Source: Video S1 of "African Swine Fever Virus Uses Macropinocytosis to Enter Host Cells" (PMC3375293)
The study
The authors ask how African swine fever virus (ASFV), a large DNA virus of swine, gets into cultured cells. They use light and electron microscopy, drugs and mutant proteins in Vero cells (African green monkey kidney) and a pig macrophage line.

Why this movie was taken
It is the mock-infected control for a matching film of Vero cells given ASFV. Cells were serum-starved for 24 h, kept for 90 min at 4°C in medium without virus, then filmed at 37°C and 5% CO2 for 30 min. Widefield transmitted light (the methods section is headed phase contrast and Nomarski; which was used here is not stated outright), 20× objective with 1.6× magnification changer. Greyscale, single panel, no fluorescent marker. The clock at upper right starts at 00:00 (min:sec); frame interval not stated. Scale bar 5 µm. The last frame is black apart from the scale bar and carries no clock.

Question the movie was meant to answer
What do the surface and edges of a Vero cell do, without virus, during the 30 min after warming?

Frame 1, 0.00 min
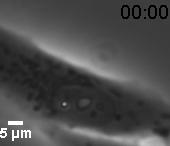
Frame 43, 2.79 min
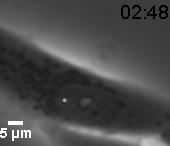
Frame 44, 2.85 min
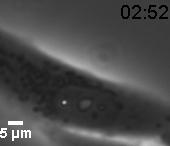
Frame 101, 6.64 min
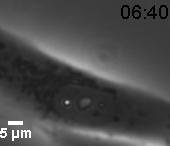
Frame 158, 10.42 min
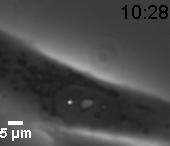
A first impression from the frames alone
The refractile body crosses the nuclear region almost straight toward the free edge; its apparent orbit is partly the nucleus sliding past it. The notes describe the body as swinging about 95° around the paler oval. In cell coordinates the path is simpler. The body travels about 7–8 µm almost perpendicular to the free edge, with little net displacement along it. From about 14 min it stays nearly level along the cell's long axis while the nucleus moves about 4 µm along that axis. It therefore does not share the nuclear translation, which is stronger evidence against a fixed intranuclear body than the swing alone. The mean speed is about 0.25 µm/min, far slower than the granule runs. Slow drag in cortex or cytoplasm, or many tiny motor steps, are inferred alternatives. Travel toward the margin is opposite to ordinary inward cortical flow. A particle or droplet on the dorsal side, sliding off the top of the nucleus, would also fit.

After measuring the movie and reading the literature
Bright speck slides slowly across a cell's nucleus
In one uninfected monkey kidney cell, a bright speck seen over the nucleus crept about 8 µm across it in half an hour and passed just beyond its visible rim, while the nucleus itself moved about 4.5 µm in a roughly perpendicular direction.

What cannot be tested comes first: this is one body in one mock cell, without labels, depth or drugs, so its identity, its level and what moves it stay open.

A bright refractile body lies over the nucleus. I tracked it with a large pale oval, a dark nuclear spot and the free margin in all 452 live frames. The sample shakes vertically, body, oval and margin together, while optical dust stays fixed, so I measured against the margin. Along the edge the halo shifts at most 0.6 µm, mainly early; one kink marker disagreed late and was set aside.

The core holds. The body moves 9.3 µm toward the free edge with little net motion along it, at about 0.3 µm/min on average, while the nucleus moves 4.6 µm along the edge. It is not fixed in the nucleus. The nuclear landmarks keep their spacing and turn only about 5°, which argues against a rotating nucleus.

Two claims do not hold. The path is not simpler in cell coordinates: it bows by 1.8 µm there against 1.0 µm in nuclear coordinates, so the 96° 'orbit' is mostly a near-straight pass beside the oval. And after 14 min the body shares about 40% of the nuclear shift along the free edge; it looks level only along the image horizontal.

What I add is the ending. Fitted from points away from the body, the nuclear rim stays 4.0-4.1 µm from the oval; the body reaches it near 27 min and ends 0.8-0.9 µm beyond it without a halt. It dims by more than half on the way while the oval does not. This favours a body above or below the nucleus, although the overshoot is small.

In the one other movie, a virus-treated cell, a smaller spot also moves 6.5 µm relative to a nuclear landmark and dims, but diagonally to the free edge. Slow crossing is thus seen in 2 of 2 cells; a straight course to the edge in 1 of 2.

The likeliest account, an inference, is an ordinary inclusion creeping in thin cytoplasm over or under a moving nucleus. Surface debris remains possible. Slow endosomes on the nuclear envelope are the nearest opened report, with Vero lipid-droplet dispersal and dorsal actin moving nuclei.

The passages returned from the text do not mention it. Figure 1C shows the body, but its '16:00' panel matches about 27:40 of the movie and its '30:00' panel matches the start, so absolute speeds are uncertain.

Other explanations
1. Body or debris on the OUTER dorsal surface carried by cortex, ~0.17. For: refractile, persistent motion (mean-square-displacement exponent 1.7), dims at the nuclear shoulder, passes the rim. Against: ordinary cortical flow runs inward, this runs outward; flow in this cell is unknown. Not excluded.
2. Mobile INTRANUCLEAR body, ~0.06. For: within the nuclear outline until about 27 min. Against: ~9.4 µm net in 30 min beside nearly still nucleoli-like bodies, and it ends 0.8-0.9 µm outside the rim without a halt. Fixed intranuclear body: excluded by a check, <0.02.
3. Nuclear rotation or roll carrying an attached body, ~0.04. Against: landmarks turn only ~5° and keep their spacing; a large roll should shift them unless all lie on the axis.
4. Stage drift, dust or tracking artefact, <0.01.
5. Apparent orbit made mainly by nuclear sliding (first reader): partly. Motion normal to the edge supplies 8.3 µm of relative displacement, nuclear sliding about 4.6 µm, and the nuclear-frame path is no more curved than the cell-frame path.

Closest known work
Nearest opened: PMC4579783 (passages): endosomes docked on the nuclear envelope are largely static, at least threefold slower than cytoplasmic ones; a few vesicles traffic rapidly over the nucleus and stop. Same: bodies over the nucleus with low mobility. Differs: MG63 cells, fluorescent toxin cargo; no slow crossing past the rim in the passages read.
PMC4446796 (opened, passages): Vero lipid droplets move along microtubules and disperse outward without glucose. Same: cell line, outward redistribution. Differs: glucose rather than serum withdrawal, hours, not measured across a nucleus.
PMC8043254 and PMC9120458 (opened, passages): dorsal actin cables move the nucleus away from the leading edge in wound-edge fibroblasts. Same: nuclear translation with a moving layer above it. Differs: flow inward; here the body moves roughly across the nuclear motion and toward a margin.
PMC5299216 (search opening only): beads bound to lamellipodia move rearward.
Left as new: only the measured course, a slow crossing of one nucleus past its rim, across the nucleus's own motion, in one cell.

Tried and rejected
2D halo registration for motion along the edge: poorly constrained, drift up to ~3.5 px; replaced by 1D halo matching. The kink marker near x=34 disagreed at frames 400 and 440 and was not used. Registration on the background dust: it does not follow the sample. Step correlation of body and nucleus after 14 min (0.35-0.53): this goes against independence, but shared image jitter inflates it, so it decides nothing. Radial profiles for depth: dimming but no usable z. Rim fit at frames 301-320 failed. My first statement that the spot in s011 moves 'largely along' the edge was by rough inspection; measured, it is diagonal. Figure pixel correlation: files not in the sandbox. Searches 19, 20, 31, 32 and 37 gave nothing closer.

